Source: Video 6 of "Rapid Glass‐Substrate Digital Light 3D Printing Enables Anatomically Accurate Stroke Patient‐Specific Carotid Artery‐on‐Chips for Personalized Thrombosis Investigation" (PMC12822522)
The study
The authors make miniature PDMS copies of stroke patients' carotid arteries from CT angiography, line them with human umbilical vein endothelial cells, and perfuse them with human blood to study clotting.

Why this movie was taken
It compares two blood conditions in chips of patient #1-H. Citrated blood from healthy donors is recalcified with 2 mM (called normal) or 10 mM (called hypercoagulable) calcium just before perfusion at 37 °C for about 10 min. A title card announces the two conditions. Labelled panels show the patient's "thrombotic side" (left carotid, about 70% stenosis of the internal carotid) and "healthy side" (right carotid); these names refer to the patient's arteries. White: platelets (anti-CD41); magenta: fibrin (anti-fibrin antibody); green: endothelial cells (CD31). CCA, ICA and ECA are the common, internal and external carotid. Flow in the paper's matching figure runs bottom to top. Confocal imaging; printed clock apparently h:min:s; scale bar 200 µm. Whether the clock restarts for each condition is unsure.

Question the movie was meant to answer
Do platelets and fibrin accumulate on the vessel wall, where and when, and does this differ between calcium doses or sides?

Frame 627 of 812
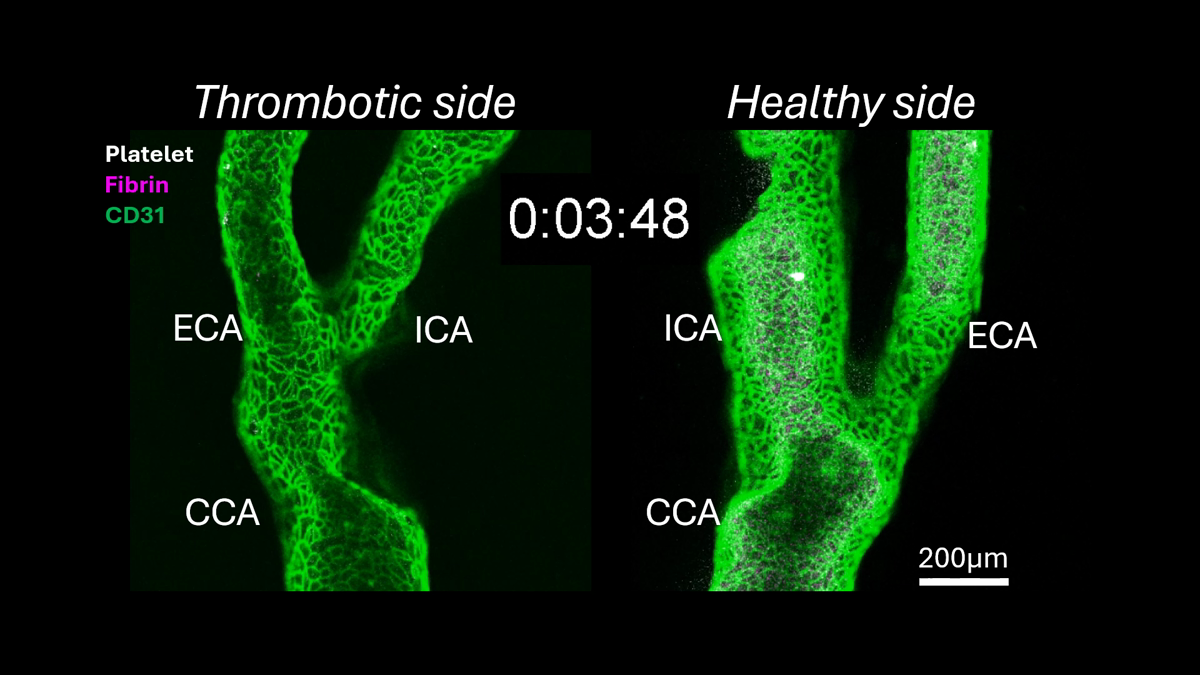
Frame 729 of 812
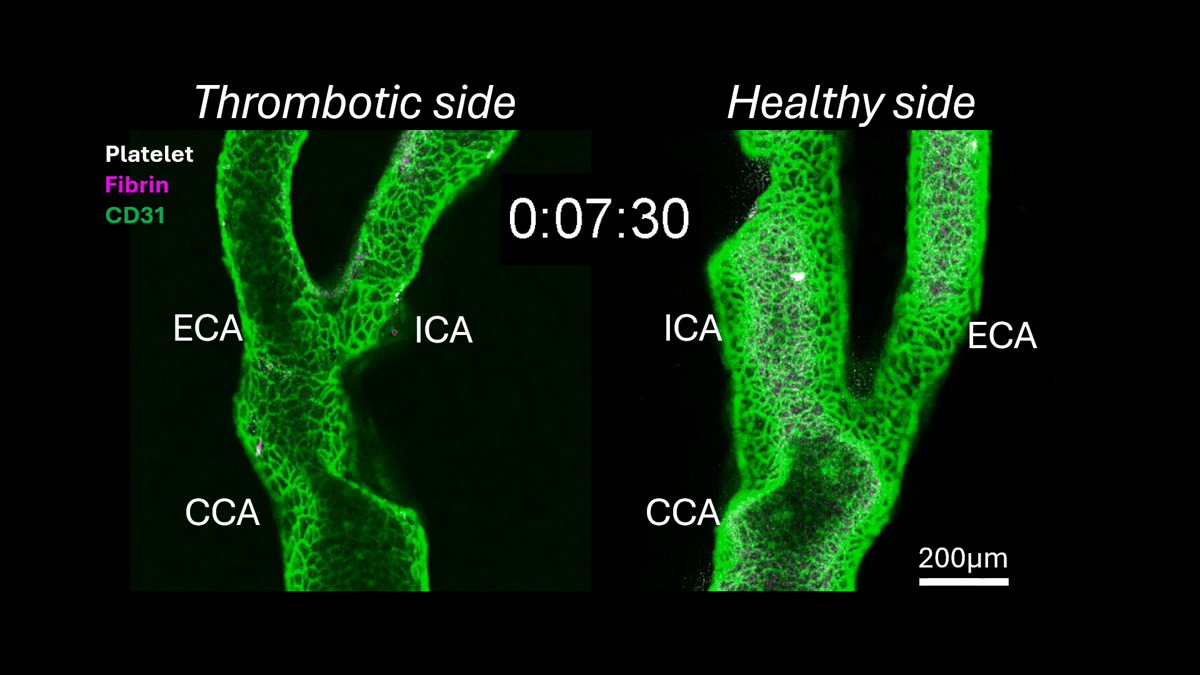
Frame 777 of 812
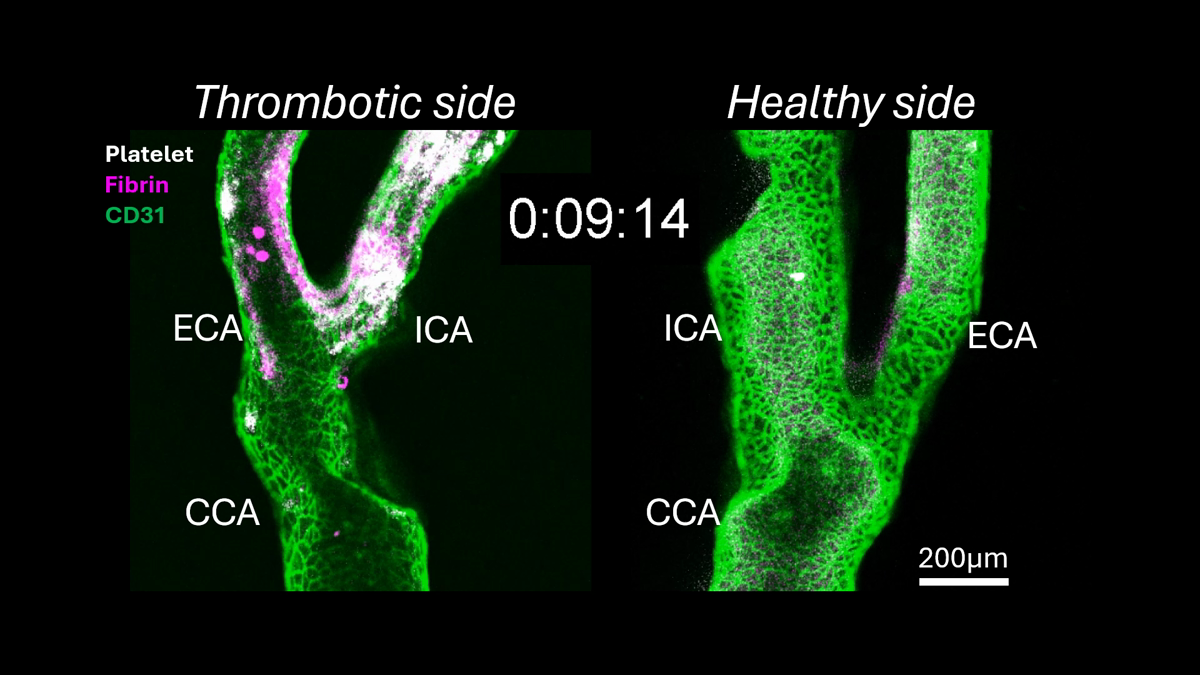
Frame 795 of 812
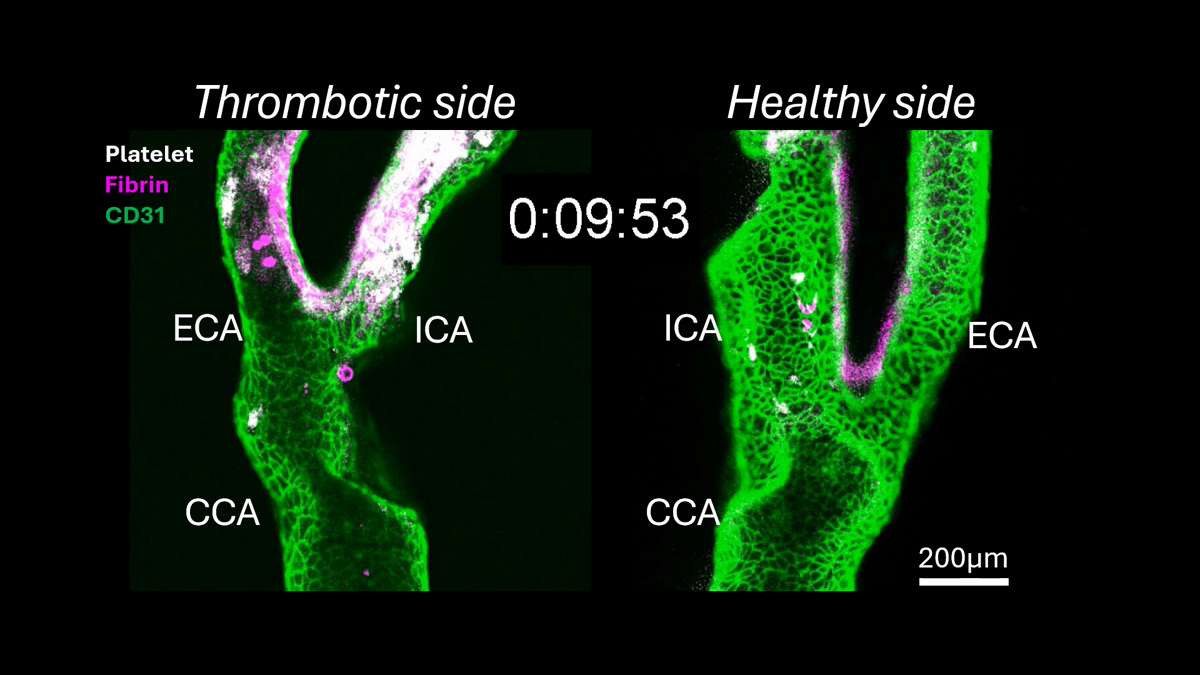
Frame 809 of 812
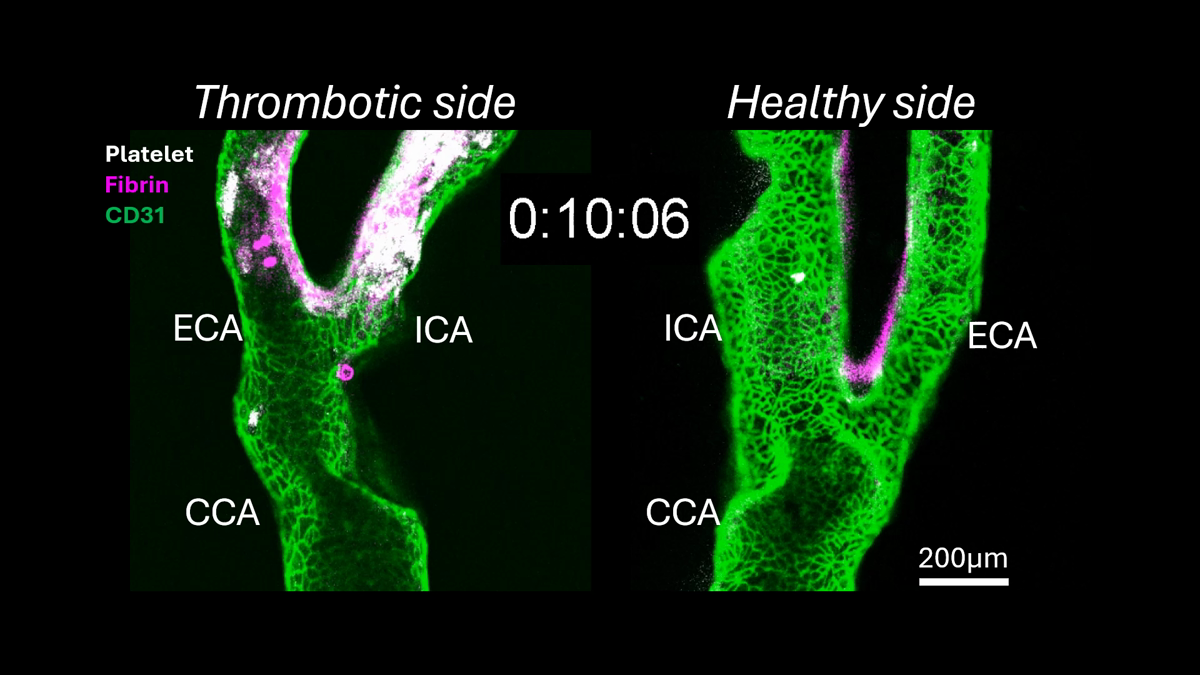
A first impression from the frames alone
Two differently shaped vessels begin clotting within about a minute of each other after a long quiet period. Seen: walls are largely quiet until about 7:04. The thrombotic divider collects platelets at 7:30 and fibrin soon after, and the healthy external carotid's inner edge gains fibrin from about 8:35. Inference: a clock carried in the recalcified blood, such as contact activation or bulk thrombin reaching threshold, may set when clotting starts, with geometry setting where and how much. The alternative is that each wall crosses its own threshold and the near coincidence is chance.

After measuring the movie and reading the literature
Clotting starts late in both carotid chips
In one high-calcium run per vessel, two miniature carotid arteries stayed nearly free of fibrin for over seven minutes and then clotted near the fork roughly a minute apart; the paper's own graphs already show this delay, and the movie cannot tell whether ageing blood or the vessel wall sets it.

The decisive test cannot be run here. To learn whether ageing blood or the wall times the onset, one must age the blood separately from the wall; the movie does not. The cause stays open.

What is seen is solid but small: 2 of 2 vessels at 10 mM clot late and 0 of 2 at 2 mM accumulate fibrin in the same boxes. On the thrombotic side platelets rise at 7:10 and fibrin at 7:41; on the healthy side both rise at the external carotid's inner wall at 8:25. First fibrin is about 44 s apart and first platelets about 75 s. The order survives every fibrin threshold tried, but the gap ranges from 36 to 91 s. The quiet is imperfect: a platelet patch comes and goes in the thrombotic external carotid near 1:12, and platelets creep up in its internal carotid from about five minutes. A late change in the healthy panel follows onset and does not explain it.

The paper already contains most of this. It states a sharp rise after 7 min for thrombotic chips and plots a lag in 4 of 4 groups, with rises read by eye at about 5.7 to 7 min. The plotted healthy mean rises at about 7 min, whereas the movie's healthy vessel starts at 8:25. Scatter between runs is as large as the gap between sides, so one pair of runs supports neither tight synchrony nor an effect of shape on timing.

A clock in the blood is reasonable. Anticoagulants and low calcium abolish most fibrin, so coagulation is needed, but this does not locate its start. A platelet mass that appears within one imaging interval and moves, and fibrin upstream of the fork in the paper's figure, hint at material from upstream. Against this, blood is recalcified immediately before perfusion, so wall exposure has the same length; platelets precede fibrin on the thrombotic side, as a wall-led start would also give; and the paper does not say the panels shared blood.

Delayed fibrin from recalcified or minimally inhibited flowing blood is familiar: several minutes and factor XI dependent without tissue factor (PMC6064720), 241 s over collagen (PMC12938410), about 16 min over endothelium (PMC5764403). 

Verdict: a real delay, already plotted by the authors, with an ordinary leading explanation. What remains is a test: hold recalcified blood for different times, with and without a contact-pathway inhibitor, in paired chips from one donor.

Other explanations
1. Wall lag: each endothelium crosses its own threshold, for example through TNF-induced tissue factor. For: TNF is in the protocol schematic (Fig 3b); fibrin forms on TNF-treated fixed endothelium (PMC4963439); platelets precede fibrin on the thrombotic side. Against: nothing decisive; calcium and drug data fit it equally. About 30%.
2. Chance coincidence of unrelated onsets. For: one run per side, wide bands in Fig 4e-g, over-a-minute scatter. Against: 4 of 4 plotted groups begin at about 5.7-7 min. About 15%.
3. Display, focus or splice artefact. For: merged, contrast-scaled video with a late change in the healthy panel. Against: onset precedes it, spreads over many images and matches separate plots. Under 5%.
4. Upstream clot or flow change, a variant of the blood-borne lag. For: sudden mass, late loss of luminal haze on the healthy side. Against: flow was not measured and the haze loss may be focus; untested.

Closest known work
Nearest: the source PMC12822522 (opened), which plots the same delayed onset for several geometries but proposes no mechanism for its timing.
PMC6064720 (opened): whole blood over collagen without tissue factor gives first fibrin at about 300-350 s (low CTI), about 200 s without CTI, blocked by anti-FXI antibodies. Same: delayed fibrin. Differs: collagen strip; pathway tested.
PMC5764403 (opened): recalcified blood (12.5 mM) in HUVEC microchannels; 16.3 +/- 2.1 min from recalcification to first fibrin, n = 9. Same: endothelium and a delay counted from recalcification. Differs: parallel microchannels rather than carotid shapes, longer delay; shows that the lag is not a fixed property of recalcified blood.
PMC12938410 (opened): recalcified blood over collagen, lag 241 +/- 39 s, 62 donors. Differs: collagen.
PMC7911484 (opened): 10 mM recalcification over TNF-treated fixed HUVECs, no thrombi without recalcification; straight channels, 10-min images.
PMC4963439 (opened): fibrin on TNF-treated fixed endothelium; supports the wall route.
PMC11356079 and PMC10716057 (opened at passages): bifurcations favour thrombus; recalcified perfusion of vessel chips. No onset comparison seen.
Left as new: only the untested idea that blood age sets onset across vessel shapes.

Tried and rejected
Whole-panel pixel counts were noisy on the healthy side because of constant platelet haze; wall boxes were used. First measuring script ran out of memory. Repeated images found and removed. Threshold scan: order stable, gap not (36-91 s for fibrin), so a precise gap is rejected. Early small-step platelet crossings (122-282 s) are the ECA transient, slow creep or haze noise and were not taken as onset. Late healthy-panel change tested and rejected as the source of onset. Scale-bar measurement failed, so areas stay in pixels. Seven literature searches returned no paper varying blood age against wall exposure in a bifurcation chip; that is a limited search.

